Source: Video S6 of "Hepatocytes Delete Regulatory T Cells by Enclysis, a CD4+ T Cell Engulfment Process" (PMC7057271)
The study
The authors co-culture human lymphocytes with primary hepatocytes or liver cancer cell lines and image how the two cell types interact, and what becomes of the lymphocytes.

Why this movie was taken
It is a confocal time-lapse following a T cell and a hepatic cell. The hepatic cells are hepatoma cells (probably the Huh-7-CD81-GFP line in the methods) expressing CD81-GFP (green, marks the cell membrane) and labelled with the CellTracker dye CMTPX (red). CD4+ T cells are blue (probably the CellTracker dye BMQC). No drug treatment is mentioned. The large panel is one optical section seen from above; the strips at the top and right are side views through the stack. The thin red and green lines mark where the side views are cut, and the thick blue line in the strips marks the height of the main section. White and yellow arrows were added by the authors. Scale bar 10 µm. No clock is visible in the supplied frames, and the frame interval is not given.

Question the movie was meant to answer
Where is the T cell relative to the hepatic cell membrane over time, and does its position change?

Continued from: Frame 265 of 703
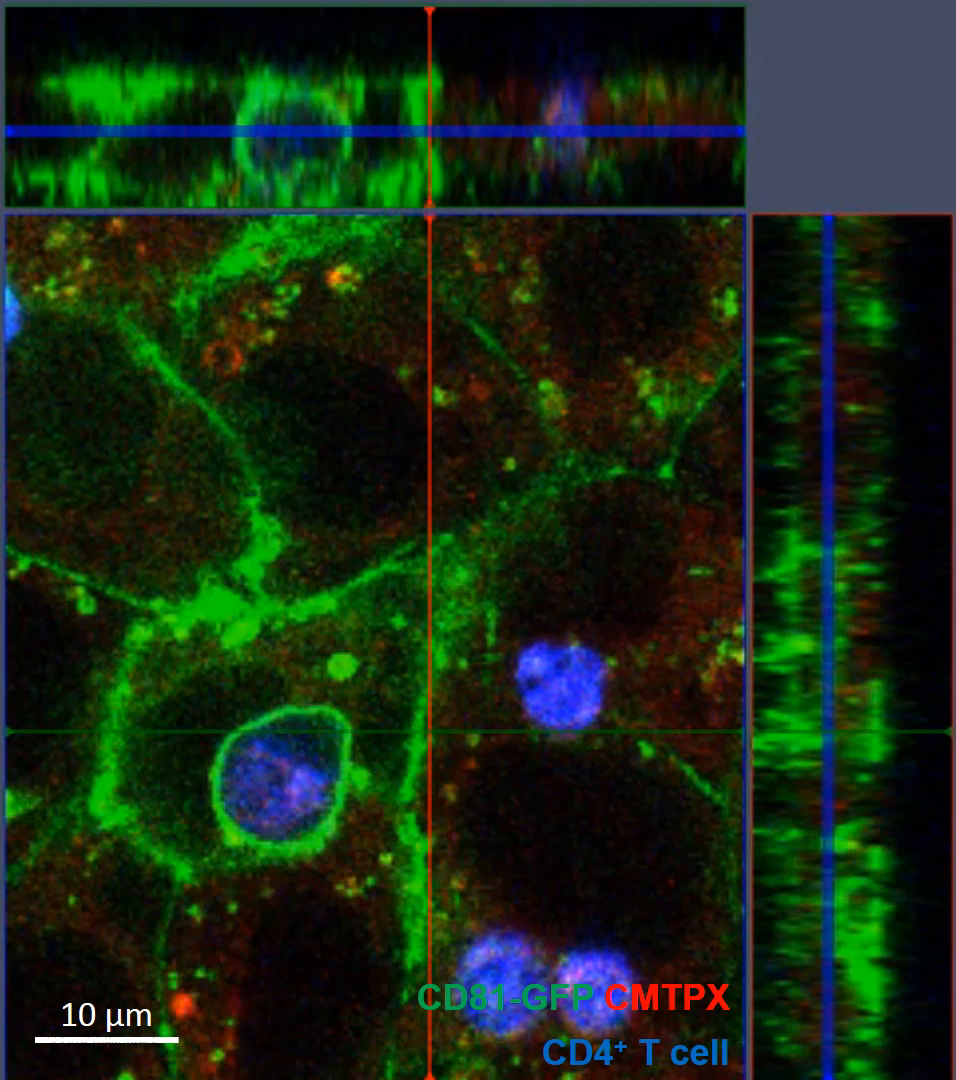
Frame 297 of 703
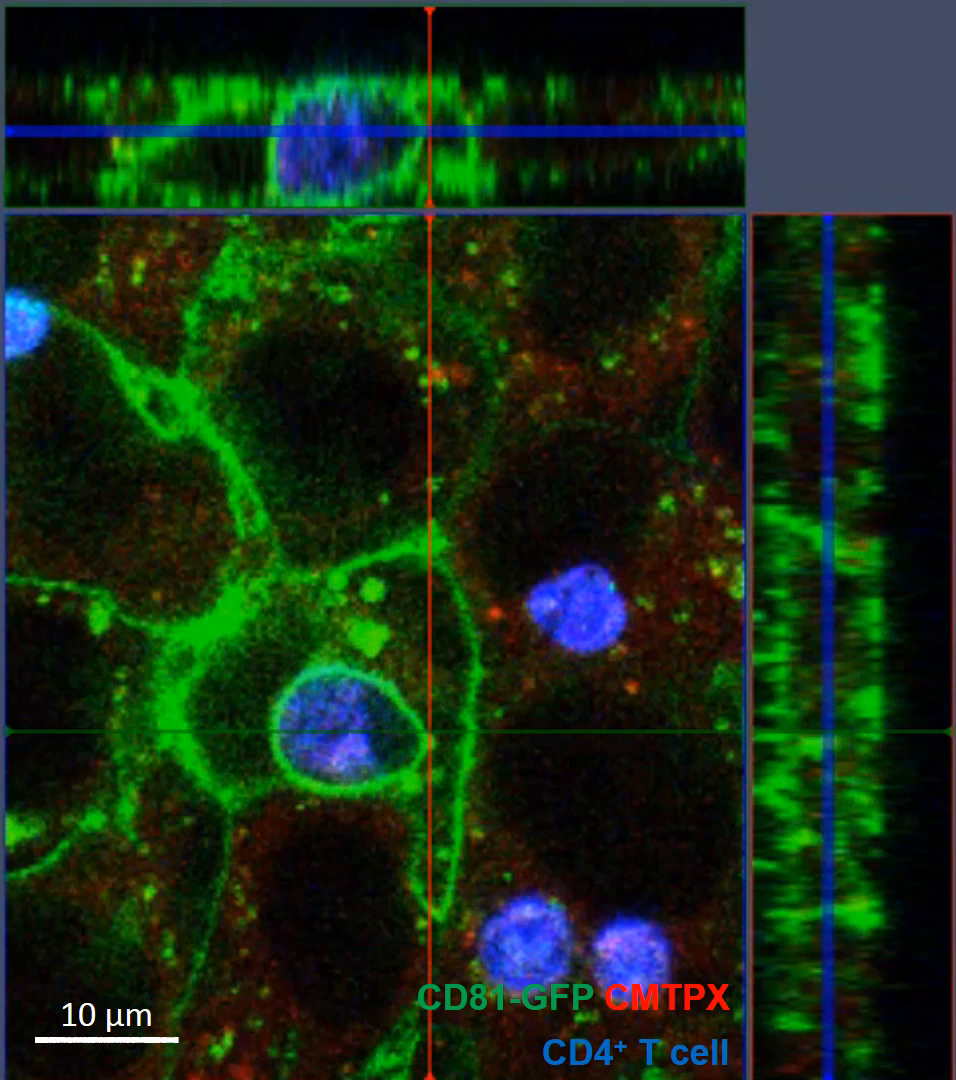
The enclosed CD4+ T cell is held in a compartment that first tightens around it and then opens up again. The CD81-GFP ring shrinks to about 9 µm and hugs the T cell, then stretches to over 10 µm, tapering toward the host's far side and leaving a dye-free space there. The T cell keeps its size, so it is the compartment that changes, probably through host cortical tension, fluid movement or membrane exchange. CD81 vesicles gather nearby, but no fusion is visible.

The side cut now crosses the middle of the T cell: host membrane flanks and roofs it. However, the dye reaches the bottom of the stack, so a basal opening remains possible, and the ring still touches the lower border.

The host draws in its nuclear side and extends a thin process between neighbours, carrying the compartment along; some of the movement is sheet drift. The other T cells gain no ring. T-cell dye briefly appears low in the stack at the field margin, suggesting that some T cells travel beneath the hepatic cells.

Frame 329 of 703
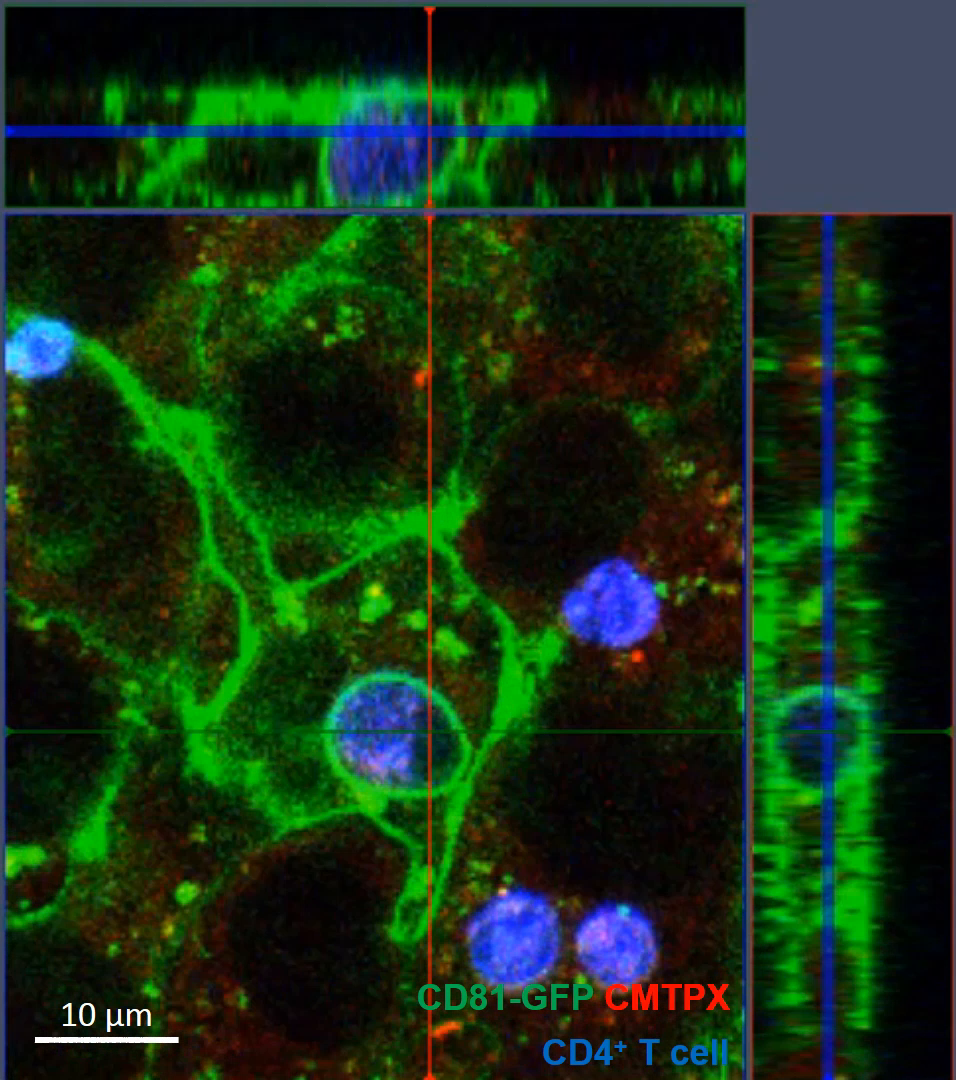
The hepatoma cell now holds the CD4+ T cell in a compartment that looks closed in depth as well as in plan, which argues against a simple pocket open at its base. The second side view crosses the compartment for the first time and shows CD81-GFP above, below and on both flanks. That cut passes beside the main dye-filled body, where the T-cell signal is dim. Under the body itself the dye still reaches the stack's bottom, so a small opening there remains possible.

The compartment moves about 3 µm across the host and becomes rounder, while the lower T-cell pair shifts slightly the other way, so this is not just sheet drift. The host reshapes with it, its nuclear-side membrane separating into distinct strands as its opposite border bulges outward; cortical contraction probably moves its contents. The T cell shows no obvious breakdown.

That bulging border grows a CD81-rich fringe almost to the travelling T cell, perhaps ruffles or filopodia, but does not enclose it.

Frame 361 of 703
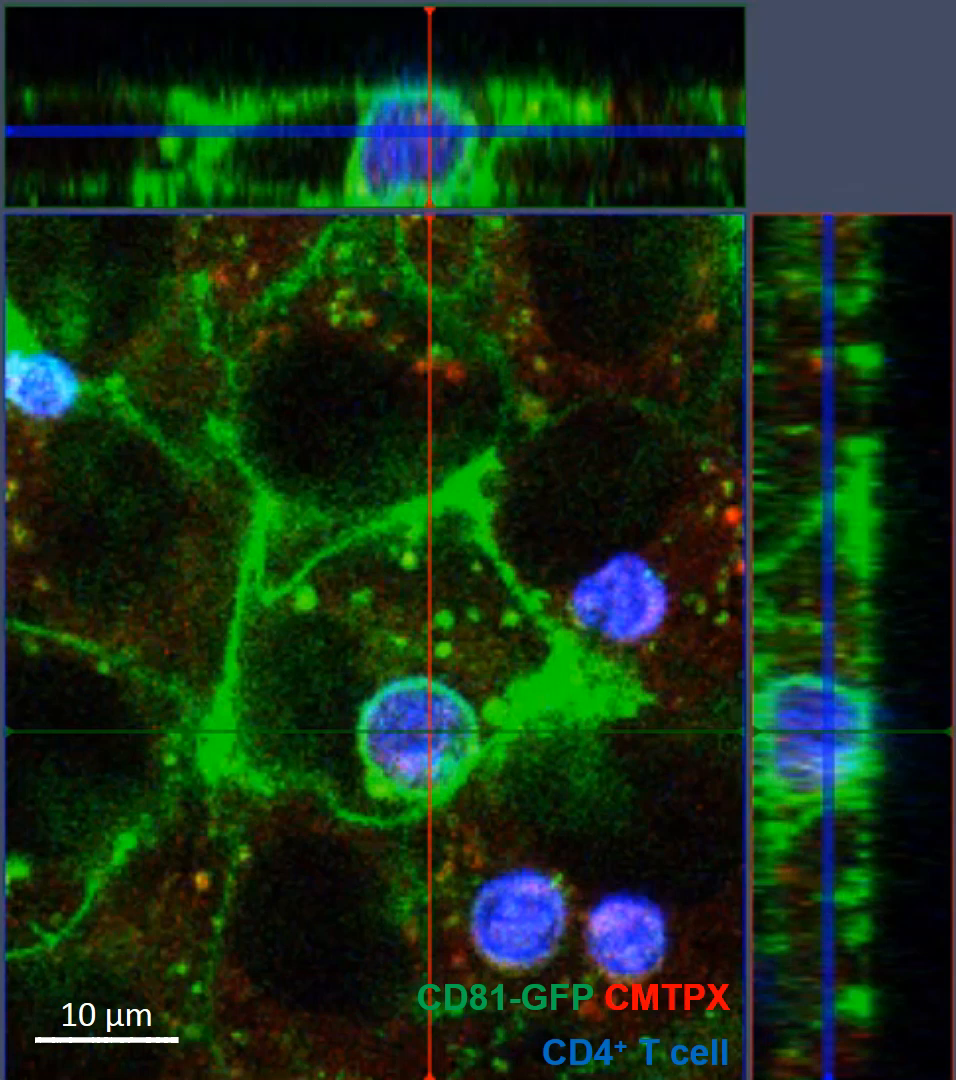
The host hepatoma cell tightens its compartment around the enclosed CD4+ T cell again, and the compartment now looks closed all round. In one step the CD81-GFP ring shrinks from about 10 to 8 µm and the dye-free space closes; it then stays snug. The T cell remains about 6 µm across with no visible fragmentation, so the slack space was probably lost through fluid leaving or host squeezing. Both side views now cross its dye-filled body and show membrane on the flanks and above. A separate depth series of these same cells at this stage, from the same study, shows the ring complete at every level the dye occupies and CD81-GFP closing over the T cell above and below. Only a gap too narrow to resolve, most likely where the ring meets the lower border, remains possible.

The host also redistributes its edge. It retracts the thin process between neighbours, while its opposite fringe grows into a broad CD81-rich sheet that spreads partly over the adjacent neighbour. CD81 vesicles disperse and some abut the ring, possibly exchanging membrane, though no fusion is visible.

The travelling T cell becomes notched beside the sheet but is not ringed; the lower pair also stays unringed.

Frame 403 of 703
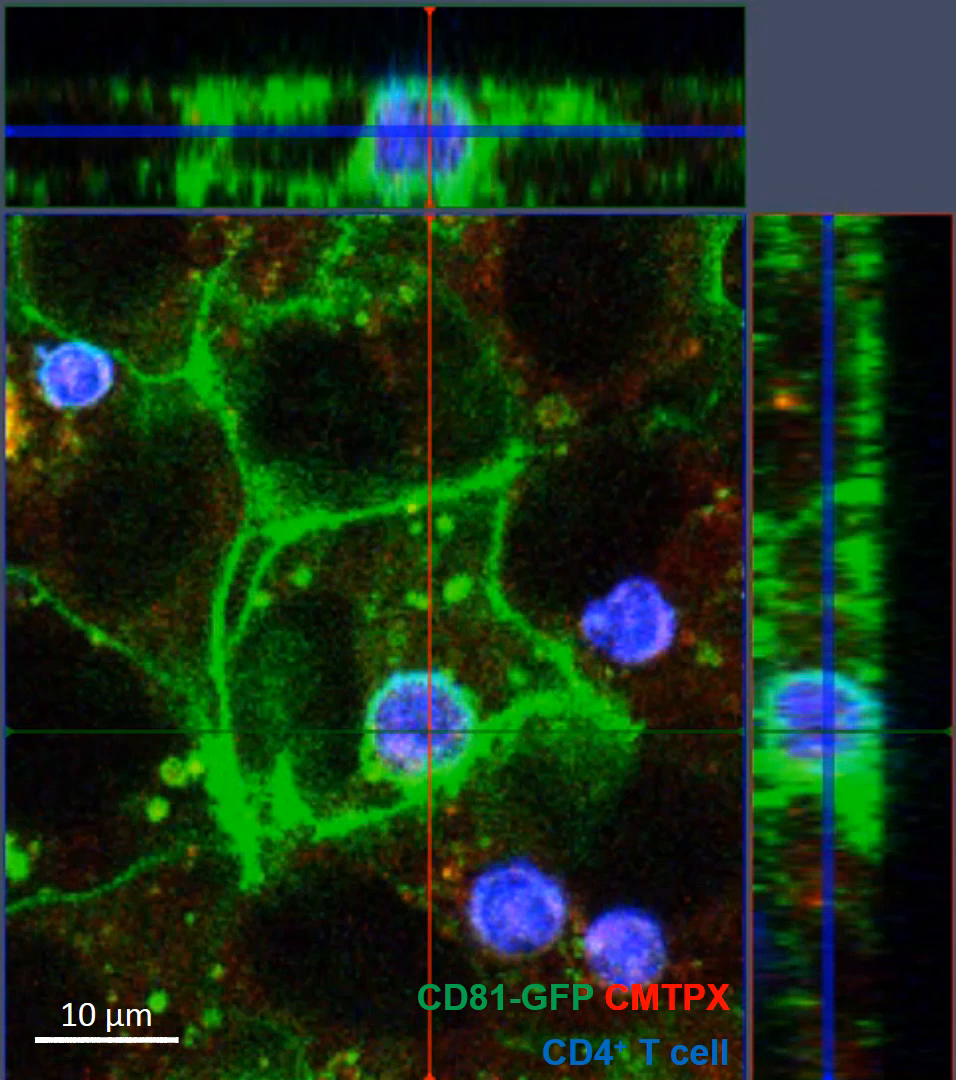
The host hepatoma cell keeps the CD4+ T cell in a tightly fitted compartment, and the case for complete internalisation grows stronger. The CD81-GFP ring narrows only slightly, to about 7.5 µm. In both side views the T-cell dye now ends above the stack's bottom, with host membrane beneath it. The ring still abuts the lower border, so a narrow opening there is not excluded. The T cell stays round and unfragmented, and its dye is about half again brighter than when the ring first appeared, the opposite of the loss expected from leakage or lysis; a better-centred section or a more compact cell could explain the rise.

Meanwhile the host reshapes around it. Its broad sheet breaks down into a narrow, hooked edge and then a curved band, while a short process between neighbours appears and is withdrawn. These reversals fit cycles of actin-driven protrusion and retraction.

The travelling T cell becomes lobed but barely moves and stays unringed, like the lower pair. At the upper margin another T cell shifts about 2.5 µm inward and carries a CD81-GFP rim; with no side cut, it could be enclosed or wedged at a cell border.

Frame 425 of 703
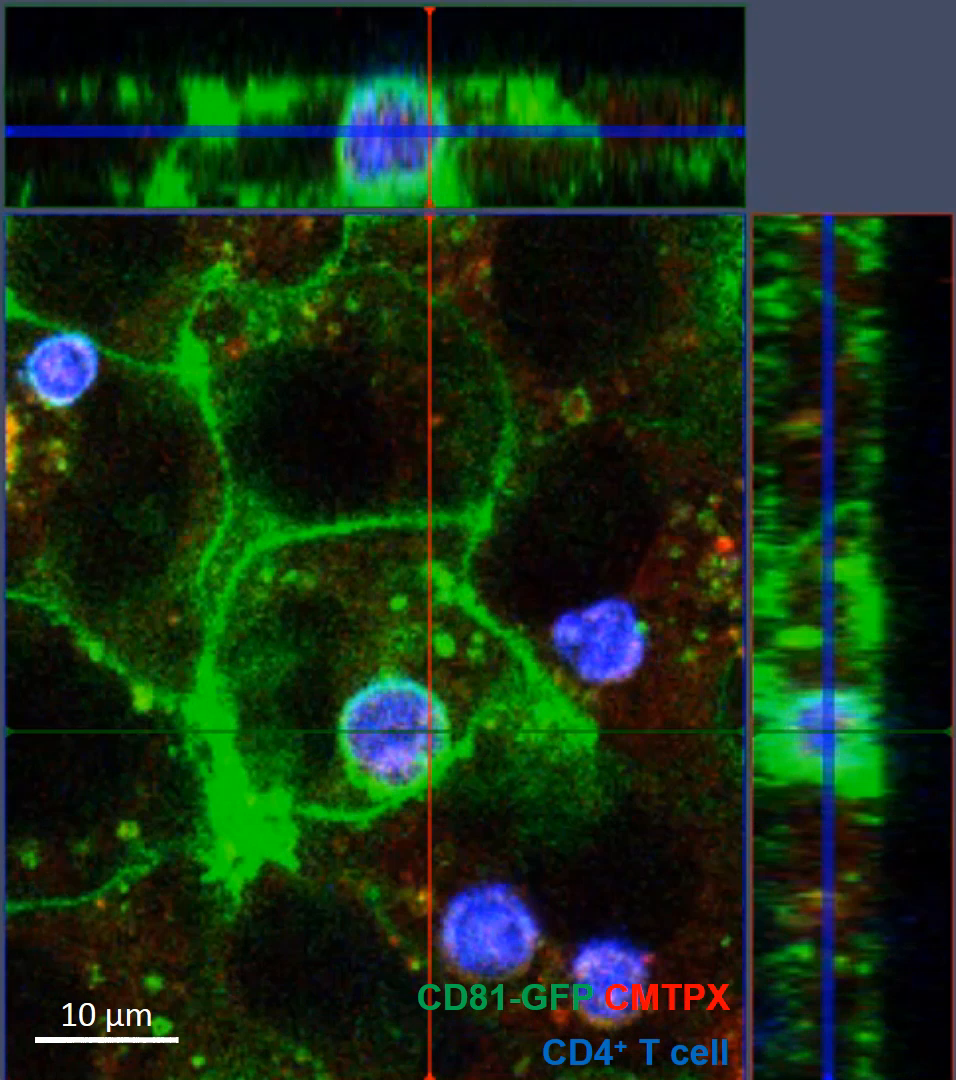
The host hepatoma cell continues to hold the CD4+ T cell in a snug compartment while the cells around it shift. The CD81-GFP ring stays about 7.5 µm across and moves roughly 2 µm toward the nuclear side. The travelling T cell and the lower pair shift 2–3 µm in broadly the same direction, so the enclosed cell was probably carried along by local movement of the sheet rather than crawling. Both side views still show host membrane above and below the dye. The ring's contact with the lower border remains unresolved, but the dye shows no fragmentation or obvious loss.

The host redistributes its edge in two steps. Its lower corner first thickens and its hooked edge smooths into a wedge; then the corner broadens into a spiky CD81-rich patch, the strands on the nuclear side merge, and the wedge tip draws back. This fits contact folds gathering at one corner through actin remodelling.

The T cell at the upper margin loses its small projection and rounds up, still rimmed by CD81-GFP. The travelling T cell stays lobed and unringed.

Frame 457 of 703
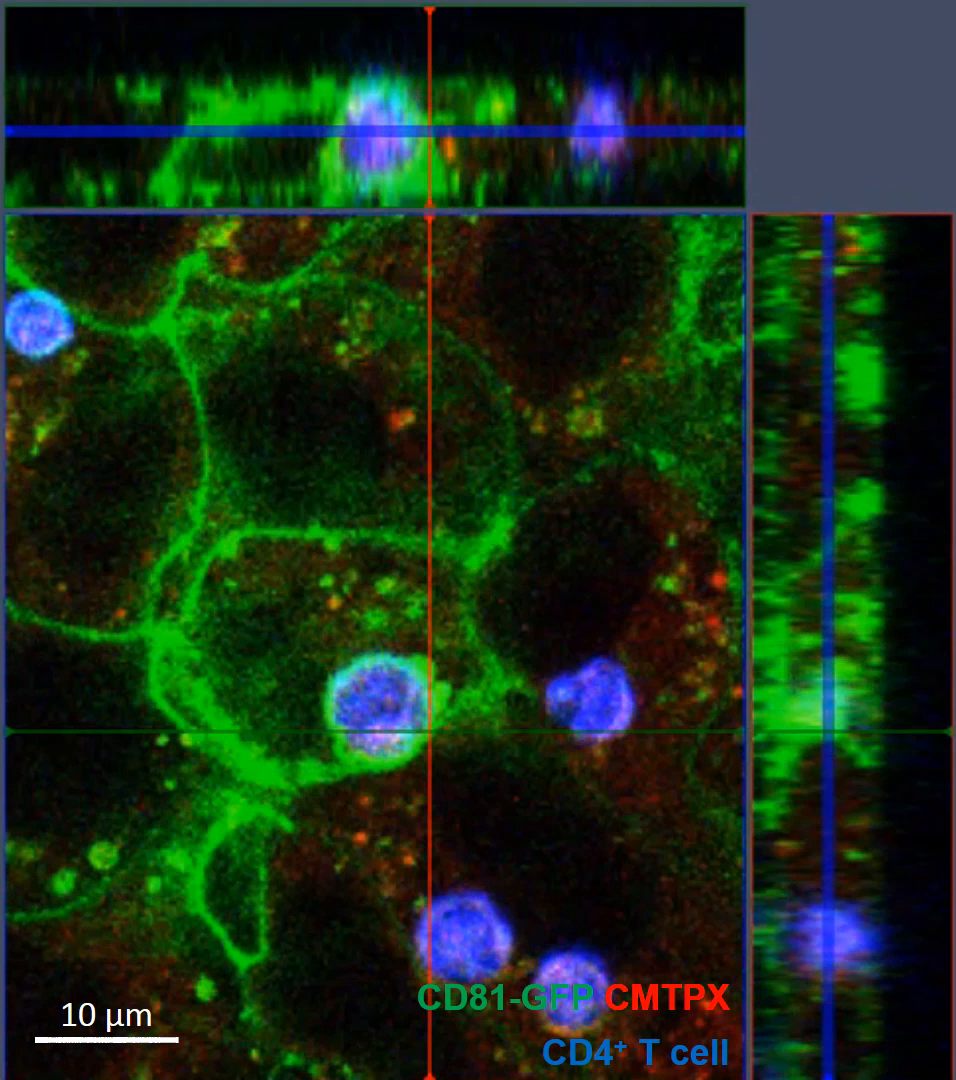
The host hepatoma cell keeps the CD4+ T cell tightly enclosed while it unfolds membrane at one corner and withdraws it on the opposite side. The CD81-rich spiky patch first frays, then opens into a thin-walled loop that grows to about 5 by 10 µm, while the wedge facing the travelling T cell shortens. The loop contains no T cell; it is probably a flattened lobe or a gap between folded membranes.

The enclosed T cell stays whole in its roughly 7 µm compartment. It shifts about 2 µm toward the host's upper border, unlike the lower pair, so host reshaping probably carries it there.

The travelling T cell moves about 4 µm along the withdrawing wedge, mostly in the last step, again suggesting active migration. The side views now cut this cell and one of the lower pair: both lie within the layer's depth without a continuous CD81-GFP envelope. Because their neighbours express little CD81-GFP, enclosure in one of them is still not excluded.

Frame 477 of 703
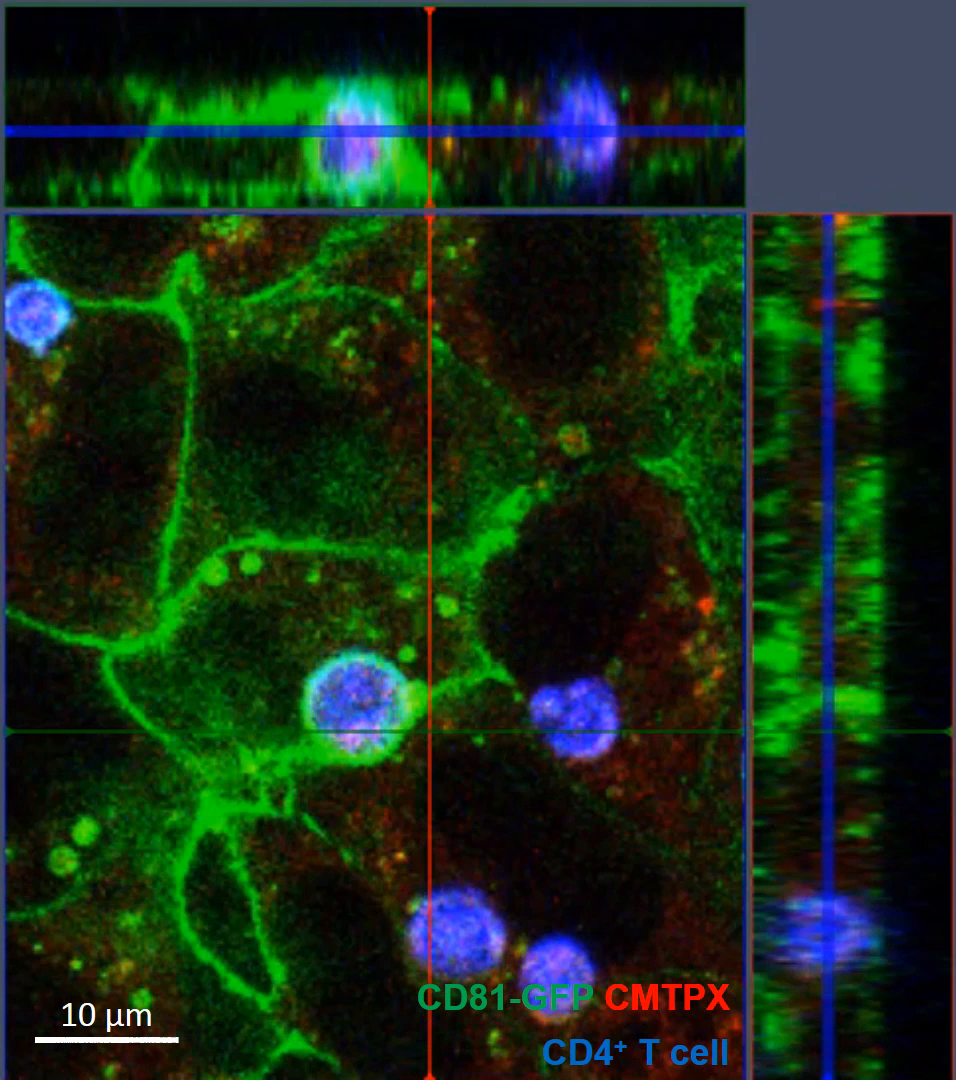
The host hepatoma cell spreads on its nuclear side, unfolding stored membrane while the enclosed CD4+ T cell stays intact. In one step the thick, doubled CD81-GFP border there thins to a single line and advances about 3 µm outward. The wedge facing the travelling T cell also thins to a narrow border with a short spike. Thick borders thinning as the cell widens fit folds and overlaps being pulled flat, although a slight focus change could contribute.

The enclosed T cell shifts about 1.5 µm toward the spreading side. Its compartment stays near 7.5 µm but becomes rounder, with membrane above and below in the remaining side cut. It still meets the lower border, where a CD81-rich body abuts it; this could be a vesicle or a fold.

The empty loop grows to about 7 by 14 µm, joined to the host by ladder-like strands, which supports a widening gap or thin lobe. The travelling T cell moves about 1.5 µm, partly with the sheet, and remains lobed and unringed, like the lower pair.

